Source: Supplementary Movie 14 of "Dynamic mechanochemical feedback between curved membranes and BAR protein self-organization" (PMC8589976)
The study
The authors make a fluorescent supported lipid bilayer on a stretchable PDMS sheet, stretch it and slowly release it so that excess lipid comes off as tubes or buds, then inject the N-BAR protein Amphiphysin and follow membrane and protein over time. This is a cell-free system using purified human Amphiphysin 1.

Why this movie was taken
It is one of the recordings of tubes formed by the release. The left panel is the lipid channel (bilayer with rhodamine-labelled lipid), the right panel Amphiphysin labelled with Alexa Fluor 488. The hexagon is the patterned area: fluid bilayer inside, lipid monolayer outside. Insets at lower left of each panel magnify the boxed region (green, lipid; magenta, protein). Spinning-disk confocal, focused by hand slightly above the bilayer plane. The printed clock runs from 0 to 596 s over 224 frames; spacing may be uneven. Scale bar 5 µm. The protein concentration and injection time in this movie are not known here.

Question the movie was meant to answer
Does Amphiphysin bind the membrane structures, when and where, and does their shape change over time?

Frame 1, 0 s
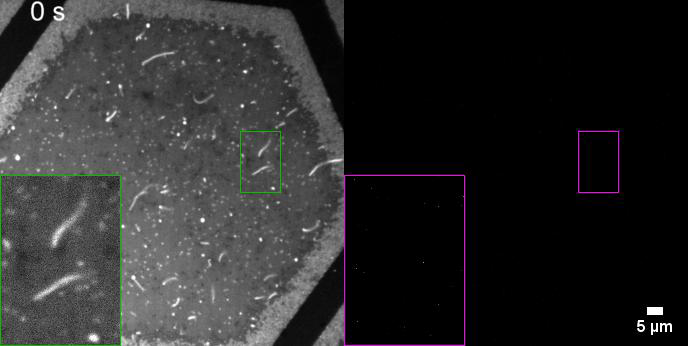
The system is a fluid lipid bilayer on a stretchable sheet, plus one protein, Amphiphysin. When the stretched support relaxes, its area shrinks but the lipids can barely be compressed, so the membrane expels its excess area as tubes and buds. These protrusions are made mechanically, without any protein coat. In cells, Amphiphysin works at the necks of endocytic pits. Its N-BAR domain forms a crescent-shaped dimer that binds negatively charged membrane through its concave face and inserts amphipathic helices into the outer leaflet. Other work shows that it senses curvature at low coverage and imposes curvature at high coverage, assembling into a scaffold around narrow tubes. The experiment asks whether it prefers these ready-made curved structures over the flat bilayer, and whether it then remodels them.

At 0 s the membrane is already shaped but has no detectable protein. Within the hexagon, the bilayer carries scattered tubes several micrometres long, straight or gently curved, among many compact spots that are probably buds, though some could be short tubes seen end-on or adhering vesicles. The inset shows two smooth, continuous tubes. The Amphiphysin channel shows only isolated noise, with nothing matching those tubes, so their present shape reflects membrane mechanics alone and serves as the baseline.

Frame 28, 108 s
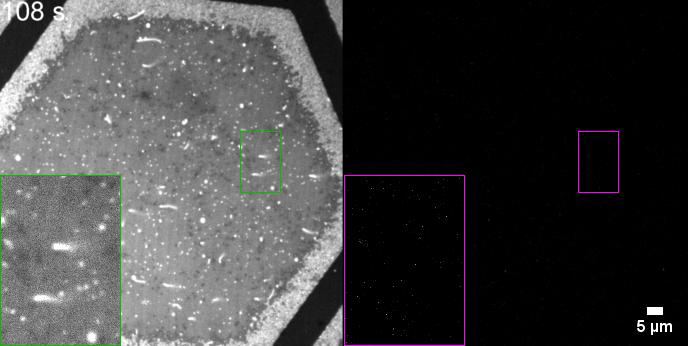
The tubes behave as flexible membrane tethers, each held to the bilayer at one end while the rest swings in the liquid. In the inset, both bases stay in place while the free parts bend and reorient within seconds, as expected from thermal motion and flow. The injection is marked from 44 to 60 s. From 52 s tubes across the hexagon swing nearly parallel and extended, so injection flow probably dragged them into line; the upper inset tube then spans 9–10 µm. By 108 s many lie along a different common direction.

Both inset tubes look shorter at 108 s, but their far ends fade into blur and they were long at 88 s, so they have more likely tilted out of focus than retracted. Their crossing at 72–92 s resolves into two separate tubes, which argues against lasting fusion.

In single frames Amphiphysin still marks no tube or bud. Averaged from 68 to 108 s, however, its sparse specks coincide with buds once a constant displacement of about 4.5 µm between the two channels is allowed for, a match that was absent before injection. Sparse binding has therefore probably begun, although a little lipid bleed-through is not excluded. No protein-driven remodelling is evident.

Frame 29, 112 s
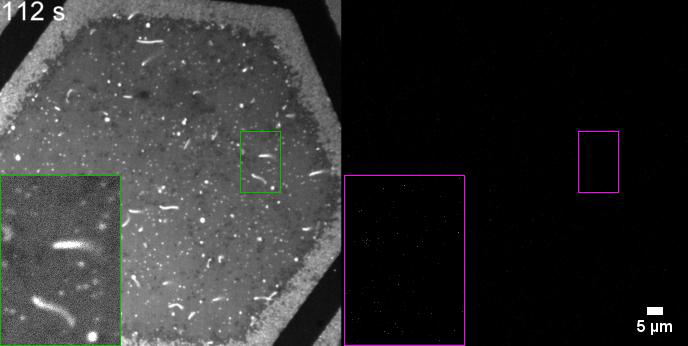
The tubes are still bare lipid structures, and within four seconds both inset tubes again show several micrometres of length from unchanged bases. The lower one now bends away from its earlier direction. This supports the earlier reading that they had tilted out of view at 108 s rather than retracted, since regrowth of both at once is unlikely. The flat bilayer and the surrounding monolayer dim together while the protrusions sharpen, which fits a focal plane moved slightly higher, not lipid draining from the sheet into the tubes.

Elsewhere, a faint kinked streak is now a curved tube, and an angular bright body separates into a compact bud-like spot and a short rod. Some apparently compact or irregular structures are therefore probably tubes seen foreshortened, so bud counts from single frames would be too high.

Amphiphysin still shows only scattered specks that outline neither tube, so these changes reflect tether motion and focus, with no sign of protein-driven remodelling.

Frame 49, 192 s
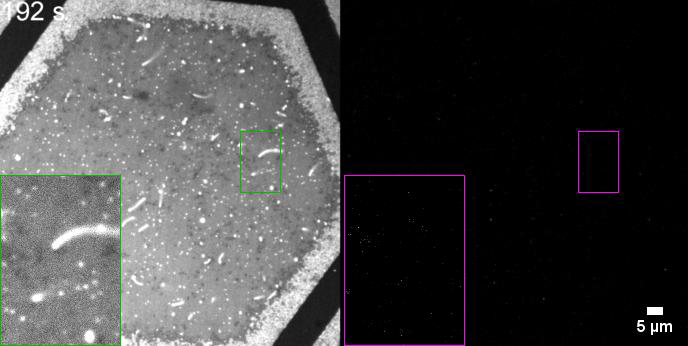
The tubes remain flexible tethers whose shapes are still governed by mechanics. The upper inset tube keeps its base while its free part alternates between long and short: several micrometres at 152 and 164 s, a stub at 180 s, then a long smooth arc at 192 s. Such repeated recovery fits tilting through the focal plane better than lipid flowing in and out.

The lower tube shows mainly its base at 192 s, with a row of small spots beyond it. This might suggest beading, but some spots there were already visible at 112 s, so neighbouring buds beside a tilted tube are likelier.

The sheet and monolayer brighten together until 180 s and more small spots appear, consistent with focus moving closer to the bilayer rather than new budding.

Faint Amphiphysin specks now recur in place, one of them at 160, 176, 180 and 188 s. Allowing for a displacement of about 4.4 µm between channels, the specks fall on lipid buds across the hexagon and this one falls on the upper tube's base. Very sparse binding is therefore probable just over two minutes after injection, close to the detection limit. Neither tube is outlined along its length.

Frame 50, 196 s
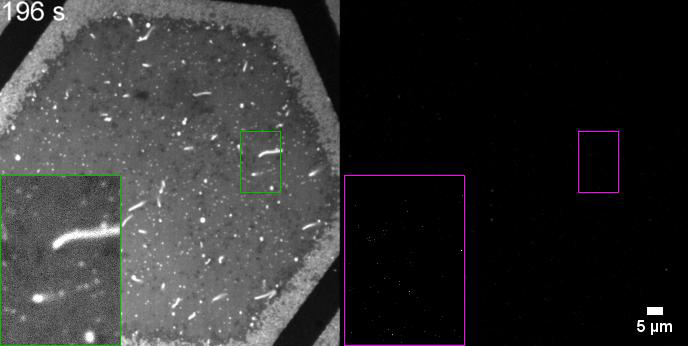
The tubes are still flexible tethers, and within four seconds several have swung or changed their bend without any visible coat along them. The upper inset tube keeps its base but turns from a smooth arc into a short bend followed by a straighter section. A long, fading tube in the upper part of the hexagon becomes a short rod at about the same base, more likely tilted than retracted. Several short tubes there now lie roughly parallel and a curved one nearby has straightened, so a weak flow may be aligning them, although tubes lower down point differently.

Sheet and monolayer dim together and many small spots fade, consistent with focus moving up again rather than buds being lost. The lower inset tube now shows a faint streak leading from its base toward the spots, which favours a tilted tube beside neighbouring buds over beading.

Amphiphysin specks still trace neither tube, but across the hexagon they continue to match buds at the same displacement between channels. Any bound protein is too sparse to be expected to change shape, and nothing suggests protein-driven remodelling.

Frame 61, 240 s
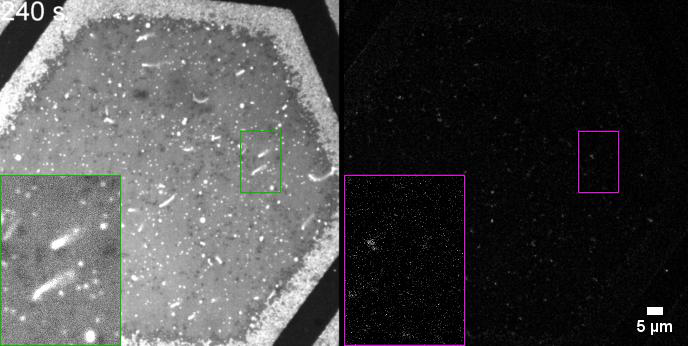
Amphiphysin now becomes visible on curved membrane, about three minutes after injection. Its signal is barely above background until about 216 s, then rises to a fine haze at 240 s, with discrete spots scattered across the hexagon and traces of the patch outline. Once a displacement of about 3.5 µm between the channels is allowed for, the spots coincide with buds and tube bases, so they are unlikely to be random aggregates on the support. The strongest inset spot, which brightens from about 208 s, falls on the upper tube's base.

The haze is less specific. It also rises in the lipid-free gap outside the pattern, to about half the level over the bilayer, so part is probably protein in solution or stuck to bare support. Because the display cuts off weak signal, the sharp onset may also be partly a threshold effect.

Neither inset tube is outlined along its length. The tubes still behave as flexible tethers: the upper swings and appears shorter, while the lower lengthens by 216 s, shrinks to a stub and returns as a rod. Such reversals fit tilting, and the protein has not visibly stiffened or reshaped them.

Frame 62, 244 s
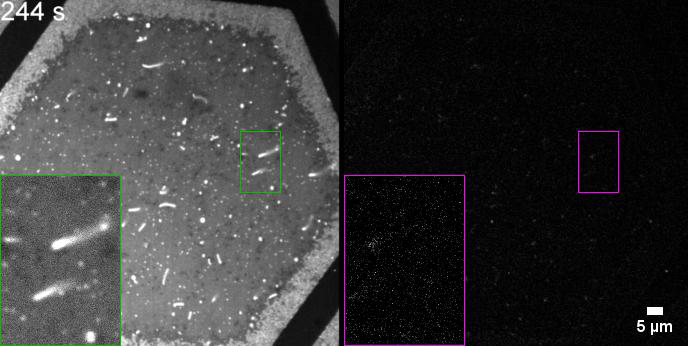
The tubes remain flexible tethers with no visible coat along their shafts. The upper inset tube keeps its base but shows more of its length, apparently reaching a spot already present at 240 s, so it probably overlaps a neighbouring bud rather than having formed a swollen tip. The lower tube's bright part shortens slightly. Elsewhere a straight diagonal tube becomes a nearly horizontal arc, and two compact spots in the upper hexagon now appear as short, faint tubes. Sheet and monolayer dim together, so focus has probably moved up, exposing upright tubes rather than catching new ones forming.

The Amphiphysin haze over the hexagon hardly changes although the lipid sheet dims. That is what protein in solution above the bilayer would do, and a similar haze over the lipid-free gap points the same way; weak adsorption to the sheet may add to it. The recurring protein spot on the upper tube's base dims slightly but persists. Neither inset tube is outlined, and nothing indicates unbinding.

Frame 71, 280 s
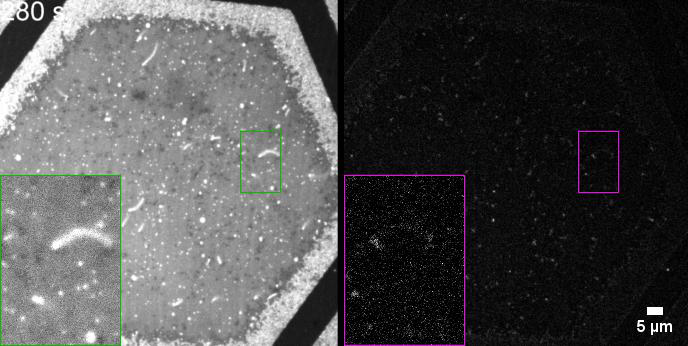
Amphiphysin continues to collect on buds and tether bases, though too sparsely to reshape them visibly. The spot on the upper tube's base persists through 244–280 s, and a fainter one on the lower tube's base recurs by 268–272 s. By 280 s a third weak patch joins them, with a hint of an arc between it and the upper spot. All lie displaced from the lipid structures by the same amount and direction, about 3.5 µm, as do spots across the whole hexagon, so this is misalignment between the channels. The faint arc is then the first hint of protein along a tube shaft.

Background over the sheet roughly doubles in the same interval and also rises outside the lipid, so more protein has probably arrived in solution. Sheet and monolayer lipid brighten again, so closer focus explains part of the gain, and binding along the shaft remains tentative.

The upper tube still shrinks to a stub at 264 s, then recovers as a long arc by 272 s, while the lower fades to its base. That reversal favours tilting, and shows the tubes remain flexible, without a stiffening scaffold.

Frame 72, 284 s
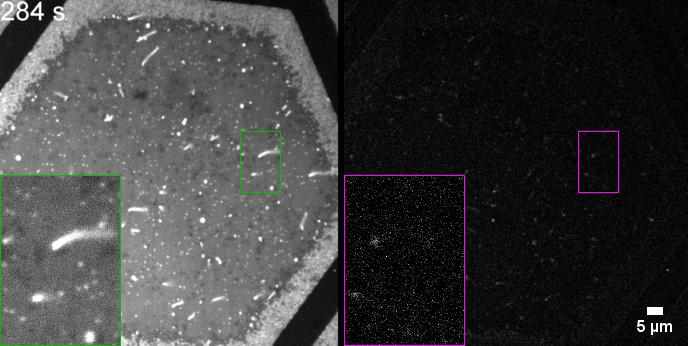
The tethers still swing freely, so whatever Amphiphysin they carry is not yet holding their shape. Within four seconds the upper inset tube keeps its base while its arc flattens and its far half fades into blur. A compact spot with a faint trail near the hexagon's right edge now appears as a clear rod, and a curved tube left of centre lies straight. Sheet and monolayer dim as these protrusions sharpen, so a higher focus and tilting explain the changes better than new tube growth.

The two Amphiphysin spots matching the inset tube bases persist, with the same offset from the lipid, which modestly supports real attachment there. The third patch and the hint of an arc largely disappear as the upper tube's far part leaves focus. That would fit protein on the tube, but the signal is near noise, so unbinding cannot be inferred. Nor do the spots show a preference for necks: bases move least and are simply easiest to detect.

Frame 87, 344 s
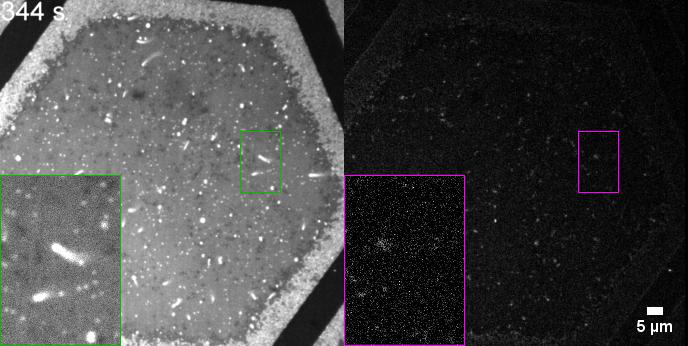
Amphiphysin is probably still accumulating at low density on curved membrane, while the tethers stay flexible. The protein patch on the upper inset tube's base recurs throughout, and weaker specks recur near the lower tube's base, but neither tube is clearly outlined along its length. In several frames between 304 and 332 s the whole protein image shifts sideways, and at 320 and 332 s by about 9 µm, which carries the patches out of the inset without any unbinding. Across the hexagon, signal on buds and tubes grows only modestly relative to lipid, with compact spots slightly ahead of long tubes.

The lower tube best shows the mechanics: it curves at 296 s, shrinks to a stub by 312 s, returns as a long arc at 324 s, bends into a shallow U at 336 s, and is a short rod at 344 s. Such bending argues against a rigid scaffold. The upper tube reaches 6–7 µm at most here, against 9–10 µm around injection, but its far end fades with focus, so real shortening is suggested rather than proven. Its apparent tip at 344 s meets a spot that was already there when the tube pointed elsewhere, so it is probably a neighbouring bud.

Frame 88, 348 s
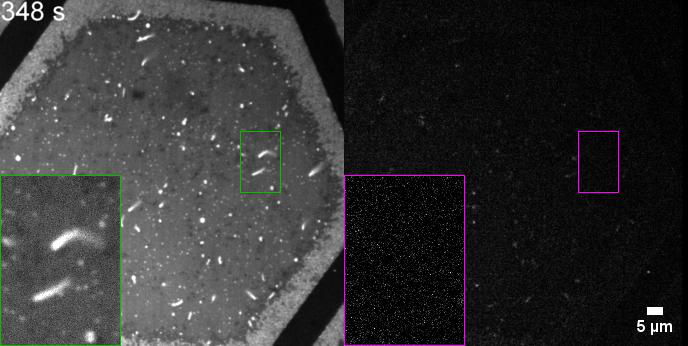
The tethers remain flexible, and their motion gives no sign of a stiffening Amphiphysin coat. Within four seconds the upper inset tube goes from a nearly straight rod to a bent arc, its base fixed and its far half fading out of focus. It swings off the spot its tip met at 344 s and a faint spot stays behind, supporting the neighbouring-bud reading. The lower tube shows more of its length from the same base. Left of centre, a blurred, compact spot becomes an oblique rod, and the tube at the right edge swings from horizontal to oblique. Sheet and monolayer dim together, so higher focus and tilting explain this better than growth.

The Amphiphysin patch seems to vanish from the inset, but the whole protein image has jumped sideways, leaving it about 9 µm out of register with the lipid and carrying both tubes out of the inset. With that displacement allowed for, protein spots still fall on buds across the hexagon and on the bases of both inset tubes. The protein therefore stays bound, and the blank inset says nothing about unbinding. The slightly weaker spots fit the higher focus.

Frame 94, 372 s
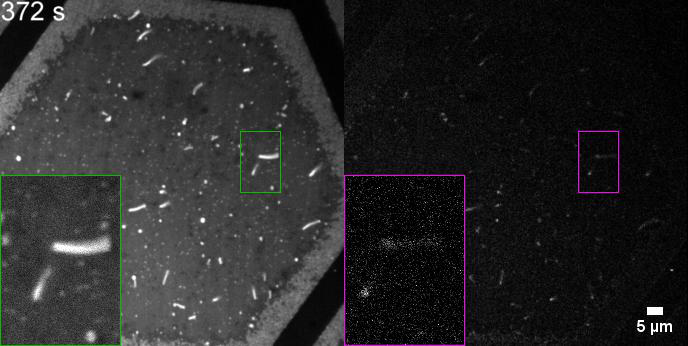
Amphiphysin becomes visible along the tethers themselves, about five minutes after injection. From 360 s onward its signal traces the upper inset tube along most of its length, and by 364–372 s it also marks the lower tube, mainly near its base. The blank protein inset at 348–356 s is not a protein-free state, because the protein image was then displaced sideways, and some tubes elsewhere were already faintly outlined. Across the hexagon, protein on tubes relative to lipid has roughly doubled since about 250 s, which a fixed lipid bleed-through would not produce. The clearer shafts therefore reflect gradual loading plus the higher focus, not a sudden onset. The sheet's protein signal does not rise, fitting a preference for curved membrane, though focus above the sheet favours tubes.

The upper tube stays nearly straight from 360 to 372 s, possibly early stiffening, but flow or chance could explain that. With both ends in focus it measures only 5.5–6 µm, against 9–10 µm around injection, and looks thicker, so it has probably shortened slowly while almost bare, as a tube relaxing toward a bud would. The lower tube still bends, shrinks to a spot and reappears as a rod, so the coverage is probably too sparse for a rigid scaffold.

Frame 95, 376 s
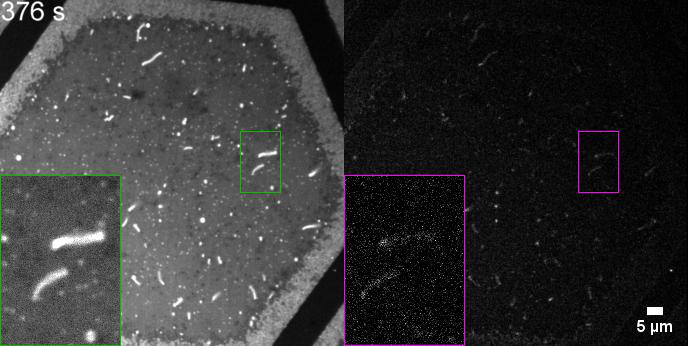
Amphiphysin is now on the lower inset tether along most of its visible length, not just near its base, and that tether still bends. When the lower tube swings into a longer arc, a protein trace of matching curvature appears with the usual channel offset. The upper tube's trace also persists as its free end tilts. Protein that changes shape with the membrane is hard to explain as aggregates stuck to the support, so this strengthens the case for binding. The base-heavy signal at 372 s on the lower tube probably reflected which part was in focus, not a preference for necks. Two tubes near the top of the hexagon are also faintly outlined.

Coverage is probably still below a rigid scaffold. Left of the hexagon's centre, a straight tube becomes bent and two compact spots appear as short rods, consistent with tethers bending and tilting rather than growing. The upper inset tube remains nearly straight, but stiffening is unproven, and neither inset tube shows clear constriction or fragmentation.

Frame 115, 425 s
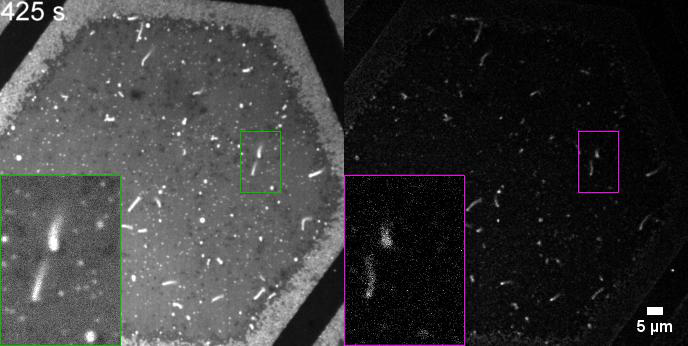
Amphiphysin is accumulating on the curved membrane: by 425 s its signal stands out on tubes across the hexagon, while the flat bilayer stays near background. The gain is gradual and exceeds the earlier focus-related flicker, as expected if dimers keep arriving from solution, although focus or display contrast may contribute. From about 408 s, a faint protein patch with the usual channel offset also recurs on the compact bud in the inset, so binding is probably not restricted to tubes.

The coated tethers remain flexible. The upper inset tube bends at 402 s, foreshortens to a spot by 422 s, then reappears as a rod in a new direction at 425 s, with protein following each change. That weakens the possible stiffening I raised at 372 s. The lower tube similarly swings, shrinks to a spot and returns, so these are tilts rather than retractions. Its tip approaches the upper tube's base at 388 s, but the two separate again without lasting fusion. Coverage therefore still appears too low for a rigid scaffold, and neither tube shows clear constriction or breakage.

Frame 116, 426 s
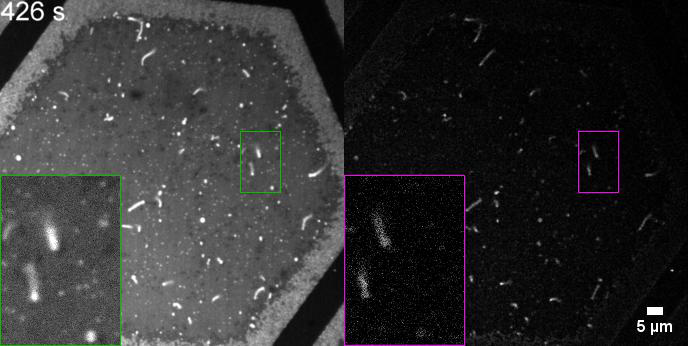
The tethers carry Amphiphysin but still reorient within about a second, so the bound protein is not locking them in place. Both inset tubes keep their bases while their free parts swing from leaning right to leaning left, and the protein traces end up in the same new orientation. Left of the hexagon's centre, one tube rotates, and a short rod nearby turns almost perpendicular. Both inset tubes swing the same way, probably through flow, but tubes elsewhere move differently, so thermal motion probably contributes.

Some protein and lipid shapes now disagree: at 425 s the lower inset tube leans in lipid but stands nearly upright in protein, close to its next lipid position. The two channels were probably imaged in sequence, so such mismatches need not mean uneven coating. At the inset's left edge a spot becomes a faint streak, probably a neighbouring tube tilting into view. One second is too short to judge protein gain, and neither inset tube clearly constricts or breaks.

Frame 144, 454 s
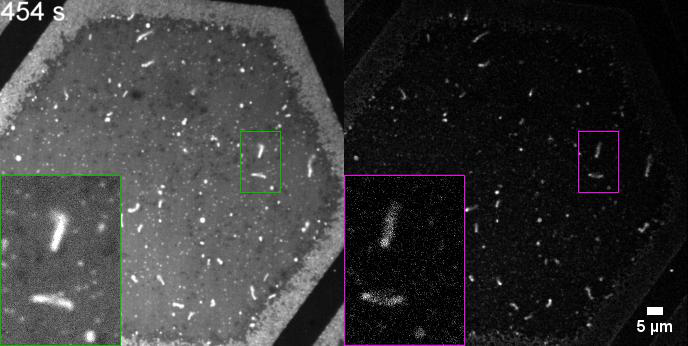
The tethers still bend sharply with Amphiphysin on them, so the coat remains too sparse or too fluid to act as a rigid scaffold. From a fixed base, the lower inset tube sweeps through arcs and rods, bends into a U at 449 s and lies nearly flat at 454 s, with protein tracing each shape.

The upper tube gives the first hint of uneven shape. At 440–445 s a knob sits at its base with a narrower shaft leading from it, and at 449 s it looks kinked and lumpy in both channels. Amphiphysin could be starting to create regions of different curvature, but a steep basal segment, folds or motion blur could look the same, and by 454 s the tube is smoother with a hooked tip. Part of the forked tip at 440 s is a neighbouring bud; at 445 s it forks clear of that bud, probably folding or moving during exposure.

Protein keeps loading onto tubes across the hexagon: from 426 to 454 s their signal above background rises by about 45%, while the sheet and the focus change little. The more uneven shapes therefore appear as coverage rises, which is suggestive but not proof of cause. Neither inset tube breaks.

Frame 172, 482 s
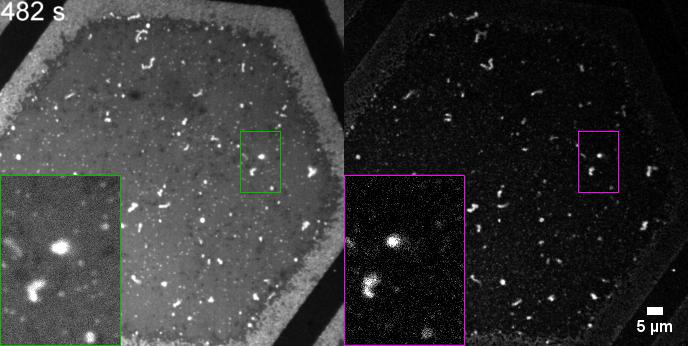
Amphiphysin-coated tubes are losing their uniform outline, though they still move about fixed bases. The upper inset tube crumples at 461–467 s into a compact, lumpy body in both channels, then reopens with a thick, protein-bright knob at its base and a thinner shaft swinging from it at 468–473 s. By 482 s only a bright compact body remains. Its longest outline in this interval is about 4 µm, against 5–5.6 µm just before, so it has folded, shortened or both. The knob's return at the same site strengthens the hint of uneven curvature from 440–449 s. Protein could be favouring narrow segments while lipid collects in wider ones, but a basal segment standing upright would also look thick and bright.

The lower tube keeps bending, from rod to shallow arc to tight hook, with protein following. Elsewhere, tubes near the top that were smooth at 459–473 s are kinked or angular by 482 s, and one near the right edge becomes short and lumpy. Several tubes changing this way makes remodelling more plausible, although flow or folding could contribute. Protein on tubes across the hexagon rises by a further fifth or so while the sheet barely changes, which fits continued accumulation. Neither inset tube visibly breaks.

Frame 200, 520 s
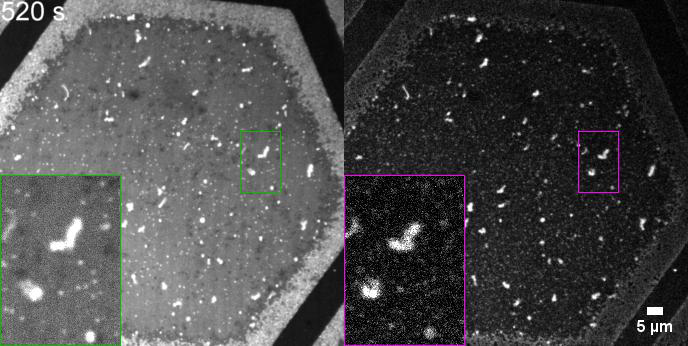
The coated tubes have probably become less uniform. They now tend to fold at sharp bends rather than sweep in smooth arcs, as if stiffer stretches were joined by flexible ones. The upper inset tube's compact body at 482 s was foreshortened or folded, because by 487 s it reappears as a jointed rod a little over 4 µm long. It then straightens, folds into a V, compacts at 502 s and ends as an L at 520 s, with protein on both arms. Tubes near the right edge also pass through V and zigzag forms to short, thick rods.

The lower inset tube changes abruptly. It was still a rod nearly 4 µm long at about 479 s, but from 484 s it is compact or a short bent rod, never longer than about 2.4 µm through 520 s, with protein throughout. Lasting shortening or folding is likely, because earlier tilts reversed within seconds. Uneven Amphiphysin coverage could keep some segments narrow while others swell, yet blur hides tube radius and the shapes alone cannot show it.

Protein on tubes above local background rises by about a quarter, while background over the sheet more than doubles and also rises over monolayer and lipid-free gap. Some of the apparent gain is therefore not curvature-selective binding. Neither inset tube visibly breaks.

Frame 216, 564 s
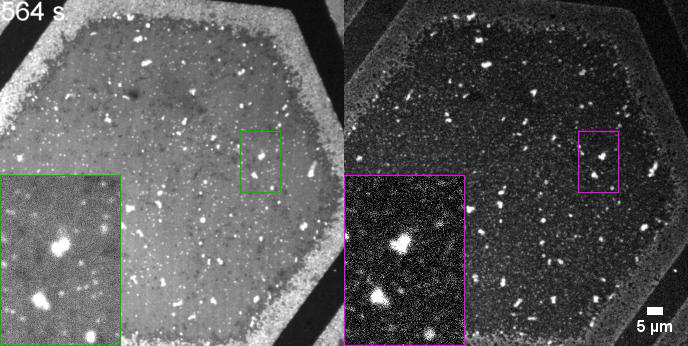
The Amphiphysin-coated tubes now fold and compact more often than they sweep in smooth arcs, but much of this is still reversible. The upper inset tube passes from an L to a U and a short rod, then stretches to about 4 µm at 536 s, with lumps along it in lipid and an uneven, wavy protein trace. It becomes a dumbbell at 544 s and a compact body at 552 and 564 s. Its compact forms are thus partly folding, yet even stretched it falls short of the 5–6 µm it reached before 460 s, so some real shortening is likely. The lumpiness could mean narrow, protein-rich stretches alternating with wider ones, though folds and blur could imitate it.

The lower tube opens into short forked shapes at 530–536 s before compacting again. Its compactness at 520 s was therefore at least partly folding or tilting, but it does not regain its earlier long arcs, so some shortening remains possible. Across the hexagon, tubes longer than 4 µm have become rare. Near the right edge, a short, thick tube becomes longer again by 564 s, which argues against uniform, irreversible collapse. Neither inset tube visibly breaks.

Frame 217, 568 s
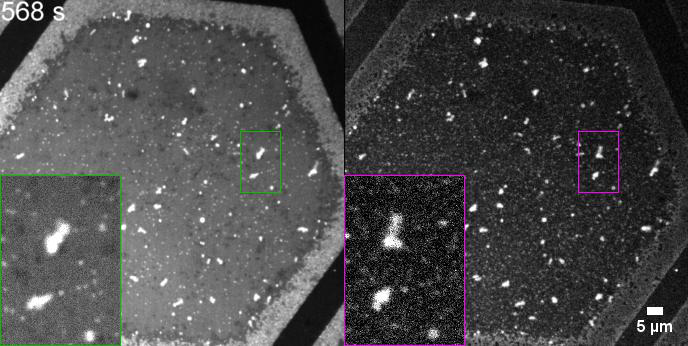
The compact, Amphiphysin-coated bodies still open within seconds, so at least part of their compaction is reversible folding or tilting rather than permanent collapse. The upper inset tube unfolds from its compact shape into a thick rod roughly 3–4 µm long in lipid, while its protein trace shows a broad, bright foot beneath a thinner, dimmer shaft. This again suggests uneven structure, but a folded basal segment would give the same foot, and sequential imaging of a moving tube could explain why the two channels differ. The dimmer shaft does not by itself show protein enrichment on narrow membrane.

The lower tube changes orientation but stays short, so its earlier long arcs have still not returned. Near the right edge, one tube kinks sharply near its brighter end, and a lumpy body below it becomes a short rod, consistent with jointed tubes refolding. Sheet and monolayer dim together, so higher focus may expose more of each tube. Neither inset tube visibly breaks.

